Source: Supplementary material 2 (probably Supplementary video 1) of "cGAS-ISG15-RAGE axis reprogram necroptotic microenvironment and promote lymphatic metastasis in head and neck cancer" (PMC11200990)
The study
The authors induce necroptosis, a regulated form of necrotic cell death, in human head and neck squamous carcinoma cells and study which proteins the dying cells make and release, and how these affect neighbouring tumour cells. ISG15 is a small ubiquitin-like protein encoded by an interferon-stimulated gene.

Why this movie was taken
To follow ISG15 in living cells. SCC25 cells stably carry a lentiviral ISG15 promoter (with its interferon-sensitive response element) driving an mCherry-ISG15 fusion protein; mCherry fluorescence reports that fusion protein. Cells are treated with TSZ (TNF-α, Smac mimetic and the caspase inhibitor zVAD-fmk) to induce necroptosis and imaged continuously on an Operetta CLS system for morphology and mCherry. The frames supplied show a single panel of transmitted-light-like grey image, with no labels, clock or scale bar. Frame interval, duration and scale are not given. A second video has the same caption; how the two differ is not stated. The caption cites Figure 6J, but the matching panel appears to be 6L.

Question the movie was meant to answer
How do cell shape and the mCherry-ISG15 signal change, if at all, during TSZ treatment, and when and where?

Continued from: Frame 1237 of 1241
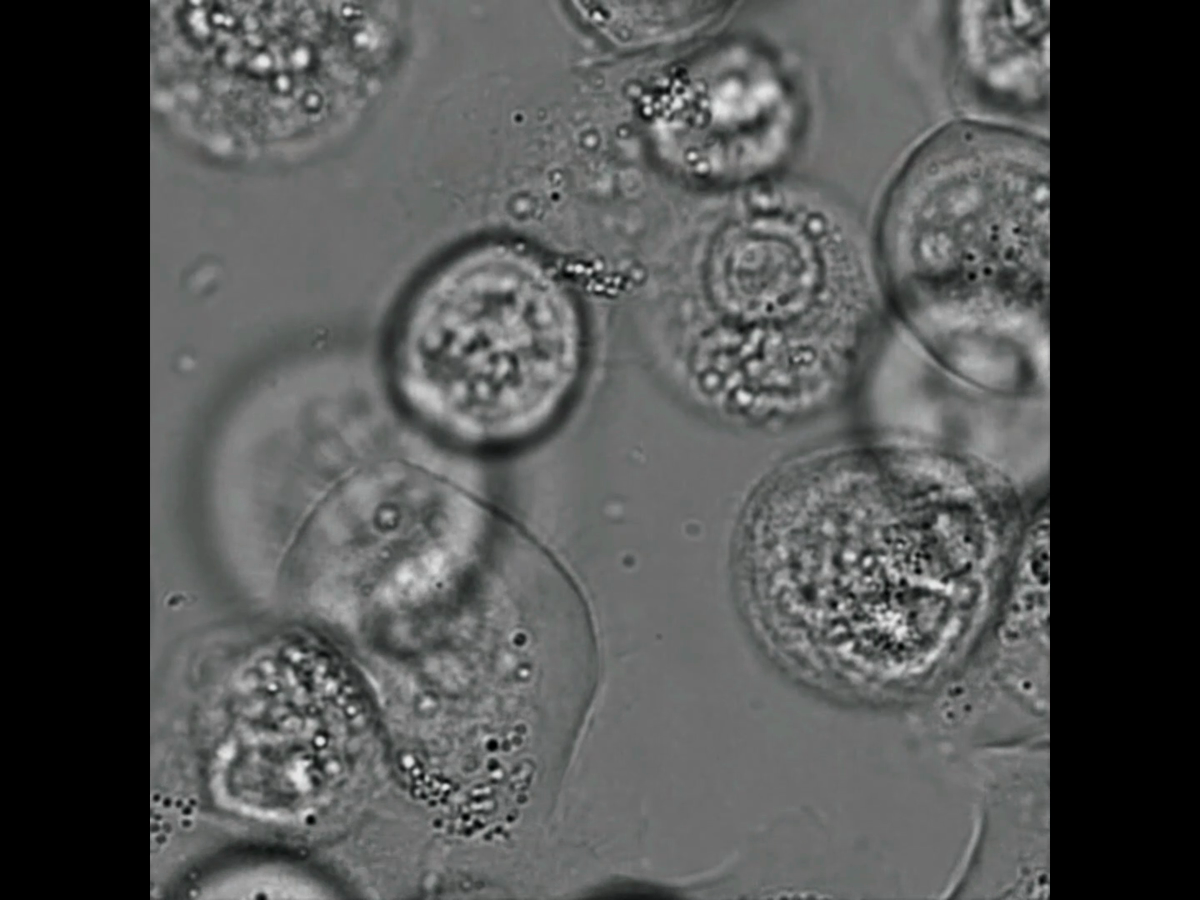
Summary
TNF-α, Smac mimetic and zVAD are known to drive RIPK1–RIPK3–MLKL signalling, which permeabilises the plasma membrane. Here the SCC25 cells begin flat and joined (frame 1), retract by frame 157 and mostly round by frame 313, probably as adhesion fails under cortical tension. mCherry-ISG15 accumulates only in some cells and at different times. The first cell gains it by frame 157, then blurs and loses visible signal. The upper-left cell gains it by frame 313 and fades by frame 781 while keeping its steep rim. The right-hand cell fills strongly only after rounding (about frames 550–796), holds a plateau to about frame 979, then loses about a third of its signal by frame 1021. By frame 1024 it has abruptly lost four-fifths of what remained, and by frame 1123 it is a pale, signal-free corpse, consistent with necroptotic membrane failure. Two cells without clear reporter collapse similarly: the lower-left cell by frame 796 and the upper-left margin cell at about frames 1225–1228. Other cells stay intact or motile to the end, so responses are unsynchronised.

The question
The movie answers partly. Cells lose spread shape first (frames 157–313). mCherry-ISG15 then rises in a minority, most clearly throughout the right-hand cell's cytoplasm while it is rounded but intact (frames 550–796, then level to about 979). That signal declines by about a third, then collapses as the cell's rim fails (frames 1021–1027). The companion movie shows the same order in another cell: signal rises strongly after the cell has rounded up, holds for hundreds of frames, then vanishes within about six frames. Expression therefore can precede lysis, and lysis probably releases the fusion protein, although no extracellular signal or uptake is seen. Reporter is not required for collapse (lower-left cell, frame 796; upper-left margin cell, frame 1228). Without an untreated control, permeability dye, MLKL marker or time scale, the movie cannot prove that TSZ caused the induction, that death was necroptotic, or how many hours each step took. Field-wide jumps near frames 796, 982 and 997 suggest skipped time, so rates across them are uncertain.

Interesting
Rounding does not end protein production: the right-hand cell gains most of its mCherry-ISG15 after contracting and rounding. This could mean a long synthetic window before MLKL breach. I am fairly confident of the gain, though chromophore maturation adds delay. Pulsed cycloheximide or nascent-protein labelling at the rounded stage would test it.

The right-hand cell fades by about a third over roughly 40 frames before its abrupt loss, much of it in two steps that coincide with field-wide jumps. Limited leakage, perhaps opposed by ESCRT-III, which is reported to delay membrane disruption by active MLKL (PMC9622947), could precede rupture. However, the companion movie's cell also fades by about a fifth while its rim stays steep, so turnover or bleaching may suffice and my confidence in leakage is low. Imaging a permeability dye with a second inert cytosolic fluorophore, with and without CHMP2A knockdown, would separate these.

The upper-left cell loses its signal yet keeps a steep rim and moving contents to frame 1237, whereas the lysed cell loses its rim and its contents become almost still. Fading may therefore reflect turnover in an intact cell. I am moderately confident that the two fates differ. Bleaching controls, lysosome or proteasome inhibitors, and phospho-MLKL staining of the same cells would test it.

